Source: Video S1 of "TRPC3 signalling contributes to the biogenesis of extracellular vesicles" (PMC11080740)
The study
The authors film the release of extracellular vesicles from human ovarian cancer cells and test whether calcium stimuli (ionomycin, histamine) and the calcium channel TRPC3 affect it.

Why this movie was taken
It is the untreated control. SKOV3 cells were transfected with CD81-pHluorin (green), the vesicle-associated tetraspanin CD81 fused to a pH-sensitive GFP. It is quenched in acidic multivesicular bodies and fluoresces at neutral pH, so it is meant to light up when they fuse with the plasma membrane; CD81 is also present at the plasma membrane itself. Cells were washed at pH 5.5, then imaged at pH 7.4 and 37°C by TIRF microscopy, which shows the region next to the coverslip. Single panel, 121 frames at 0.4 fps (2.5 s apart), 5 min. Scale bar 10 µm.

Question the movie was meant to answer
Without stimulation, do new local increases in CD81-pHluorin fluorescence appear, and if so how often, where and for how long?

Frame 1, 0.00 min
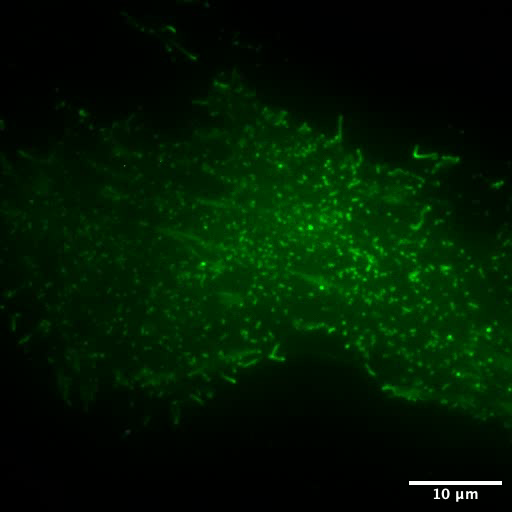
This SKOV3 ovarian cancer cell sorts the tetraspanin CD81 both to its plasma membrane and onto small vesicles held inside multivesicular bodies. When such a body fuses with the plasma membrane, its internal vesicles are released as exosomes. The acidic lumen quenches CD81-pHluorin, so fusion should relieve the quenching within seconds and give a sudden local flash, which then fades as vesicles disperse or CD81 spreads, or persists if vesicles stay stuck to the cell. The movie asks how often this happens without a calcium stimulus.

At the start, the cell already carries a large CD81 pool at neutral pH on its adherent side. A diffuse membrane haze is overlaid by hundreds of puncta, densest under the central part of the cell, with a few much brighter compact spots. Along the margins, CD81 outlines thin, sometimes bent processes, probably filopodia or retraction fibres, and some lie beyond the main footprint. The fainter elongated patches beneath the cell may be membrane folds or areas of closer contact.

One frame cannot date any spot: tetraspanin-rich domains, near-neutral endosomes, vesicles held under the cell and recent fusions would look alike. Only a spot that appears abruptly where none existed will suggest fusion.

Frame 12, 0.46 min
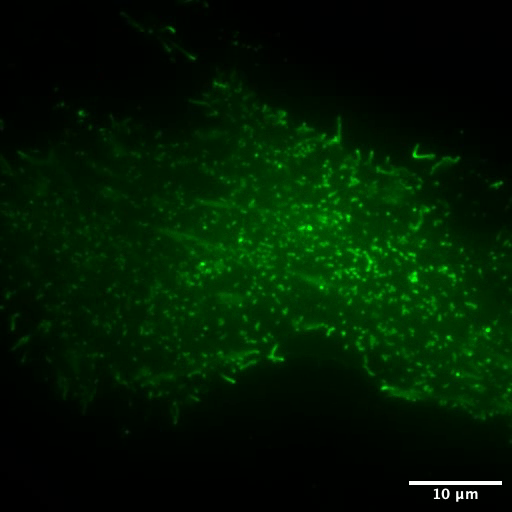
Over the first half minute the cell keeps most of its surface CD81 in place while individual puncta shift and regroup, so the basal pool is mobile without any sign of widespread release. The brightest spots persist and were already there at the start, so the movie cannot tell whether they are old fusion sites, near-neutral endosomes or tetraspanin clusters.

One punctum left of the bright central pair roughly doubles in strength, but it does so step by step between about 0.12 and 0.38 min and from a spot already visible at 0.00 min. That slow rise fits CD81 clustering, or a vesicle settling closer to the coverslip, better than sudden unquenching. The fainter member of the central pair was also present at the start and edges toward its bright neighbour by 0.46 min. The cell therefore gives no convincing fusion candidate yet.

At the upper margin, short CD81-bearing processes reposition and a curved one nearby becomes fainter and more broken, while the sharply bent ones barely change. This is probably actin-driven protrusion remodelling, a source of local signal change unrelated to exocytosis.

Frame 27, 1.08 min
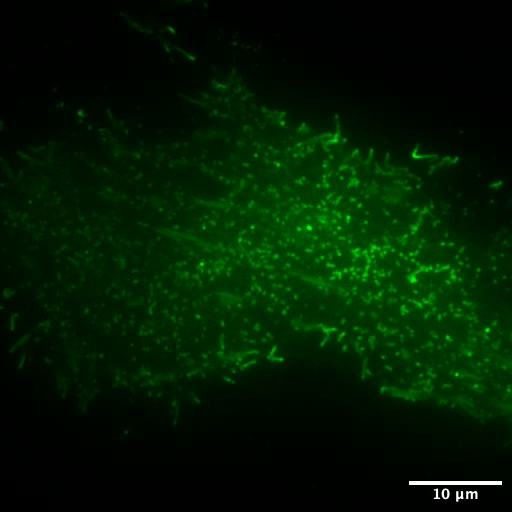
The cell now joins part of its CD81-bearing membrane into a line instead of showing a clear exocytic flash. At about 0.75 min a bright compact patch in the densely punctate half puts out a short nub, and by about 0.96 min this has become continuous with a row of puncta that was already lying there at 0.46 min, making an arm about 4 µm long that persists to 1.08 min. Because the row came first, a surface fold or ventral process bridging existing puncta is at least as likely as motors pulling a new tubule from an endosome. Fusion should give a compact burst, so I would not count this as one.

The fainter member of the central pair stretches toward its bright partner and merges with it by about 0.88 min, leaving a small separate punctum behind that is still there at 1.08 min. This looks like the movement and joining of CD81 structures that were already fluorescent. A weak spot near the centre builds over about 7 s around 0.96 min, too gradually to suggest sudden unquenching.

Along the concave margin, one short process becomes forked, and a kinked one straightens and leaves a punctum beside it, so protrusion remodelling continues.

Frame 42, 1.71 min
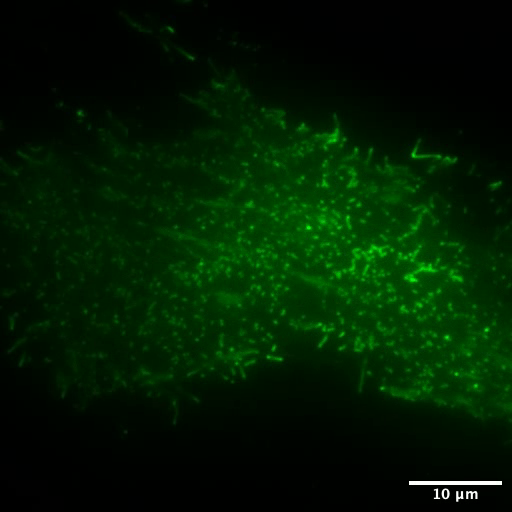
The cell keeps reshaping CD81-bearing membrane that is already at neutral pH, and only at the very end adds a faint fusion candidate. The arm extending from the bright patch shortens and thickens, and the patch becomes less compact by 1.71 min. Nearby puncta join into a more continuous, branching chain. A tubulating endosome could still do this, but so could flexible folds or ventral protrusions changing their contact with the coverslip.

At the concave margin, one process lengthens from about 2 to 3.5 µm, mostly by 1.58 min, while the V-shaped process at the other end of the concavity loses most of one arm. Processes changing in opposite ways suggest local actin growth, retraction or tilting rather than a cell-wide response.

The brightest central spot persists, so it is a long-lived CD81 structure. About 4 µm from the V-shaped process, toward the dim half, a small round spot switches on between 1.67 and 1.71 min where no punctum stood. Its onset within one frame interval would fit local unquenching, but it is faint and too new to show how it decays, and a near-neutral vesicle arriving at the coverslip would look the same.

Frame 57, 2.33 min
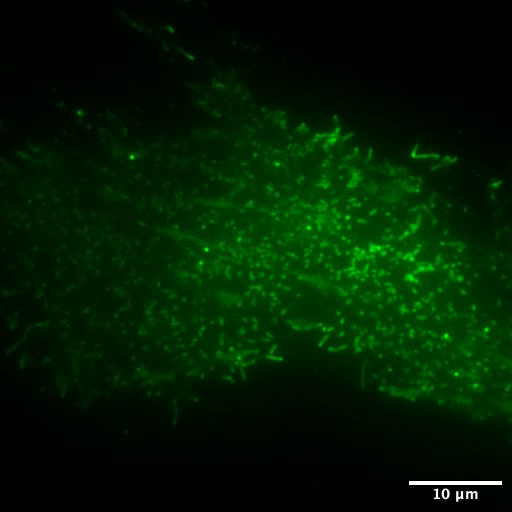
The cell now produces the best fusion candidates so far, compact CD81-pHluorin spots that appear abruptly without an added stimulus. One emerges between 1.92 and 2.00 min, where the dim half of the cell meets the densely punctate centre, and stays for at least 20 s. Another appears between 2.25 and 2.29 min near the margin of the dim half, where no comparable punctum stood before. Between them, a briefer spot lights up at 2.12-2.17 min on the faint elongated patch below the centre and loses nearly half its strength within about 10 s. A weaker one at 2.17 min sits on a moving marginal process in the dim half, so I trust it less.

Sudden unquenching as a multivesicular body opens would fit them. Persistence of the first suggests vesicles retained under the cell, or CD81 that stays clustered, whereas the quick fade on the patch fits vesicle dispersal or CD81 spreading in the membrane. Near-neutral vesicles arriving at the coverslip, and for the brief one leaving again, remain possible. The faint spot near the V-shaped process, first seen at 1.71 min, is also still present.

Elsewhere, a curved structure near the upper margin condenses into a patch by about 2.00 min and a nearby short rod becomes punctate. The branching chain largely persists. These changes more likely reflect membrane remodelling than fusion.

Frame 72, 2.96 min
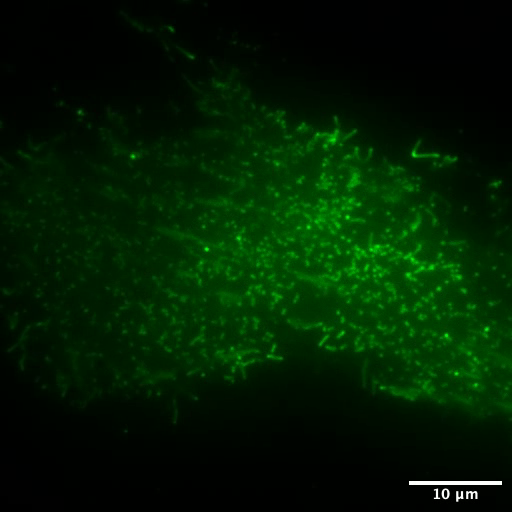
The cell keeps its two strongest fusion candidates at the basal surface. The one at the border of the dim half has lasted about 1 min without weakening, and the one near that half's margin has lasted about 40 s, dimming only modestly as the whole image softens. In HeLa cells, CD63-pHluorin fusion spots last on average about 107 s and CD81-pHluorin spots are similarly prolonged (PMC5839777), so persistence is compatible with fusion followed by vesicles staying beneath the cell. Arrival of a near-neutral vesicle that then stays docked would look the same. By contrast, the brief spot on the elongated patch sinks into its surroundings by about 2.55 min, some 20-25 s after it appeared, and the weak one on the marginal process is gone about as quickly.

Meanwhile, the bright branching chain loosens gradually, and by 2.96 min much of it has separated into discrete puncta and thinner branches. This weakens the idea of one stable tubule and favours puncta lining up temporarily or membrane folds losing contact, although a tubular endosome breaking into carriers remains possible.

Near the densely punctate centre, a short CD81-bearing rod becomes distinct by about 2.67 min and persists. Its elongated form suggests a ventral protrusion or tubule more than fusion. On the upper margin, one arm of the sharply bent process lengthens, so protrusion remodelling continues.

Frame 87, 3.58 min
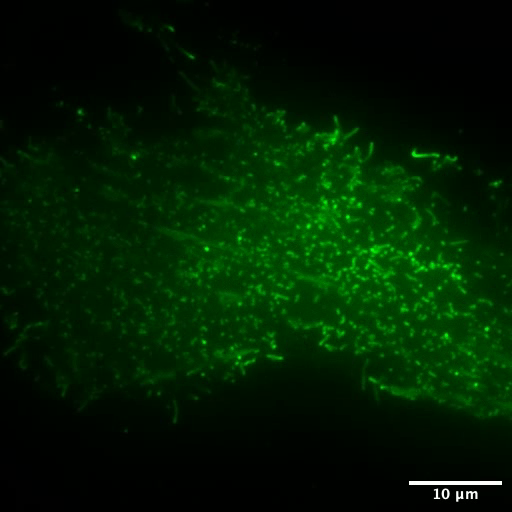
The cell now produces three more abrupt CD81-pHluorin spots. The first switches on between 3.04 and 3.08 min in the bright half, just inside the margin below the sharply bent process. It loses about 40% of its strength within roughly 15 s, then levels off and is still a distinct punctum at 3.58 min. A fast onset, partial decay and lasting remainder would fit a multivesicular body opening, with some CD81 spreading or vesicles dispersing and the rest staying at the site. A near-neutral vesicle that arrives and then docks slightly farther away remains possible.

The other two appear together at 3.58 min, about 20 µm apart in the dim half, one about 10 µm from the border spot toward the concave margin and one about 7 µm from the spot near the dim half's margin. Many puncta become crisper then, probably from a focus shift, but those only sharpen, whereas these two had no comparable punctum at their sites a few seconds earlier. They are therefore real candidates, although their shared timing calls for caution.

The candidate near the dim half's margin dims around 3.2-3.5 min and recovers by 3.58 min, which fits focus better than CD81 loss, and the one at that half's border stays bright. The bent process loses its short arm, and a neighbouring marginal process lengthens, so protrusions still remodel individually.

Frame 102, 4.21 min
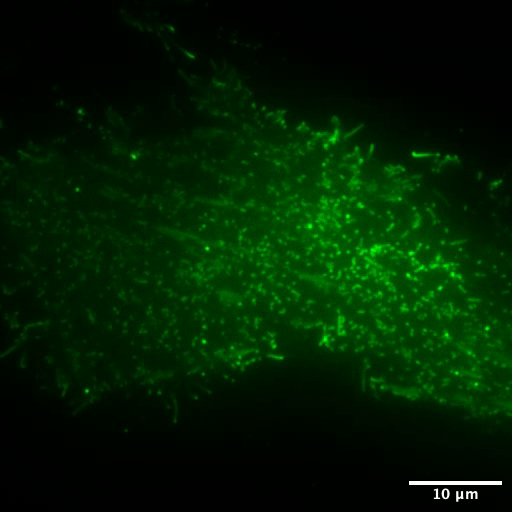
The cell produces another abrupt CD81-pHluorin spot without added stimulus, this time near the lower margin of its dim half. It switches on between 3.96 and 4.00 min where no comparable punctum stood, and is still compact and undimmed at 4.21 min. Fusion of a multivesicular body with vesicles retained beneath the cell would fit, as would a near-neutral vesicle arriving and docking. The two spots that lit up at 3.58 min, the one below the bent process and both older ones in the dim half all persist, the border spot now beyond 2 min. Retention at the site is therefore the rule among the strong candidates.

Between about 3.8 and 4.1 min, the cell also forms a CD81-bearing rod about 2 µm long just inside the concave margin, apparently by joining puncta that were already there, and it remains in place. In the punctate bright half, another line straightens and reaches about 2 µm by 4.00 min. Their elongated assembly over tens of seconds suggests ventral protrusions, folds or tubules more than fusion. The bent process beyond the upper margin loses its remaining hook and looks straight, so individual protrusions keep remodelling while most basal CD81 stays put.

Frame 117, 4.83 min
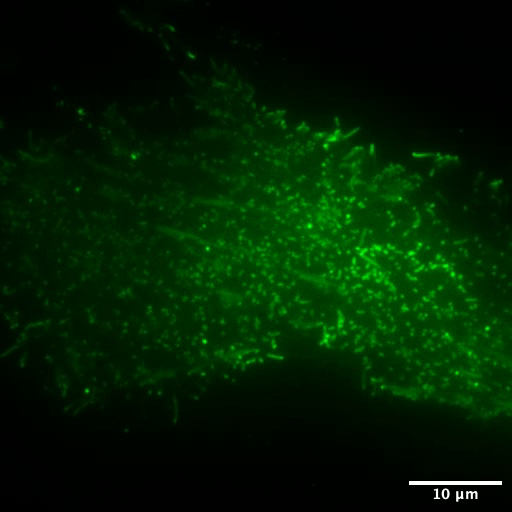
The cell adds one more brief candidate and keeps the strong earlier ones. On the upper side of the densely punctate centre, a spot brightens abruptly between 4.58 and 4.62 min and loses nearly half its strength within about 12 s. This would fit a fusion whose CD81 spreads or whose vesicles disperse, but it lies among other puncta, so a vesicle visiting the coverslip or a short-lived cluster is hard to exclude. The candidate near the margin of the dim half, now about 2.5 min old, keeps most of its strength, as do the border spot, the lower-margin spot, the pair from 3.58 min and the one below the bent process.

In the punctate bright half, the straight rod lengthens to about 2.5 µm by 4.50 min, and a fainter arm extends from its other side by 4.62 min. Growth of lines from CD81 that is already fluorescent suggests tubulation or ventral folding rather than unquenching. Marginal processes keep remodelling.

So far, about nine unstimulated candidates stand out in nearly 5 min, all from 1.67 min onward. Most persist, and only two fade fully or substantially within seconds. Basal events at this surface are thus occasional but not rare, if they are fusions.

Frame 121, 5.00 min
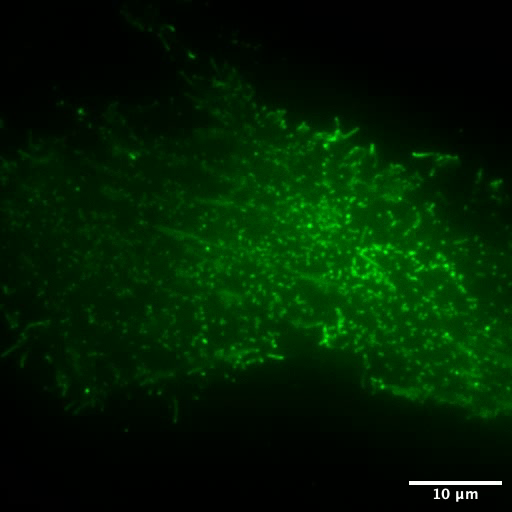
The cell produces one last brief CD81-pHluorin spot while the rest of its basal CD81 stays in place. At 4.88 min a compact spot appears about 1.5 µm from the earlier one below the bent process, and it fades steadily to near its surroundings by 5.00 min. Onset in one frame interval and loss within about 10 s would fit fusion with CD81 spreading in the membrane or vesicles dispersing, or a vesicle touching the coverslip and leaving. The six strong earlier spots remain; several look weaker at 5.00 min, but neighbouring puncta soften too, so a slight focus change could account for that. The straight rod and its fainter arm hold their shape.

Over 5 min without added stimulus, the cell therefore shows about ten abrupt local CD81 increases, scattered near its margins and toward the centre. Most last from a minute to several minutes, and three, all in the centre or bright half, fade within about 10-25 s. Constitutive fusion, often with vesicles retained beneath the cell, would fit. However, CD81-pHluorin alone cannot separate this from near-neutral vesicles docking or from CD81 clustering, and flashes shorter than 2.5 s could be missed.

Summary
This SKOV3 cell keeps CD81 both on its plasma membrane and, as known from other work, on vesicles inside acidic multivesicular bodies. Fusion should relieve pHluorin quenching and light up a local spot, but CD81 already at neutral pH dominates the signal from 0.00 min, as haze, hundreds of puncta and marginal processes.

Most of this basal pool stays in place for 5 min while puncta shift. Abrupt new spots begin at 1.67-1.71 min. Six are strong: 1.92-2.00 and 2.25-2.29 min in the dim half, 3.04-3.08 min in the bright half, two together at 3.58 min and one at 3.96-4.00 min, all three in the dim half. All six remain to 5.00 min. Briefer, weaker ones appear at 2.12-2.17, 4.62 and 4.88 min.

Meanwhile the cell remodels membrane that is already fluorescent. A patch joins a row of existing puncta into an arm between 0.75 and 0.96 min, and the resulting chain loosens by 2.96 min. In a neighbouring cluster a straight rod forms by 4.00 min and reaches about 2.5 µm by 4.50 min. Marginal processes lengthen, bend and retract individually, probably driven by actin. The haze under the bright half also rises by roughly 40% over the movie but only about 10% under the dim half, which could be CD81 delivery or closer contact with the coverslip.

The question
Partly. New local CD81-pHluorin increases do appear without stimulation: about ten, or two per minute over the visible footprint. Weaker spots on moving processes are not counted. None comparably abrupt is seen before 1.67 min, a gap too small in numbers to interpret. They are scattered, with most of the strong ones in the dim half, where detection is easier; moderate spots in the bright half would often be missed, so the count is a minimum there. The strong spots last from 1 to 3 min or more, until the movie ends. The 3.08 min spot loses about 40% in 15 s and then persists; three others fade within about 10-25 s. Compare 1.71, 2.33, 3.08, 3.58, 4.00 and 5.00 min. Fusion itself is not shown: docking of near-neutral vesicles or CD81 clustering could look alike, and one control cell gives no reliable rate.

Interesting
1. All six strong spots persist, while a few weaker ones fade in seconds. In HeLa cells, CD63-pHluorin fusion spots last about 107 s on average and CD81 spots are similarly prolonged, whereas CD9 spots are short (PMC5839777). Long spots here could thus be exosomes held beneath the cell and short ones CD81 deposited in the membrane. Confidence is moderate for the two behaviours and low for their causes. Tetherin holds exosomes on HeLa cells (PMC5033606), yet its knockout did not shorten CD63-pHluorin spots (PMC5839777), so trapping against the coverslip or other adhesion is worth testing. A brief acid wash during imaging should quench exposed CD81 but spare internal vesicles.

2. CD81 puncta repeatedly form lines, including the straight rod inside the bright half. These could be endosomal tubules, ventral folds or protrusions. The lines are clear; their identity is uncertain. A membrane-impermeant CD81 label would separate surface from internal structures, and microtubule or actin inhibitors would test what supports them.

3. A thin process beyond the upper margin, a line at 0.00 min, shrinks to little more than a compact spot by 5.00 min. It may be retracting, detaching from the coverslip or breaking up, possibly shedding vesicles independently of multivesicular bodies. The shortening is fairly sure; shedding is a guess. Imaging CD81 with a membrane dye and actin, in three dimensions, would test it.

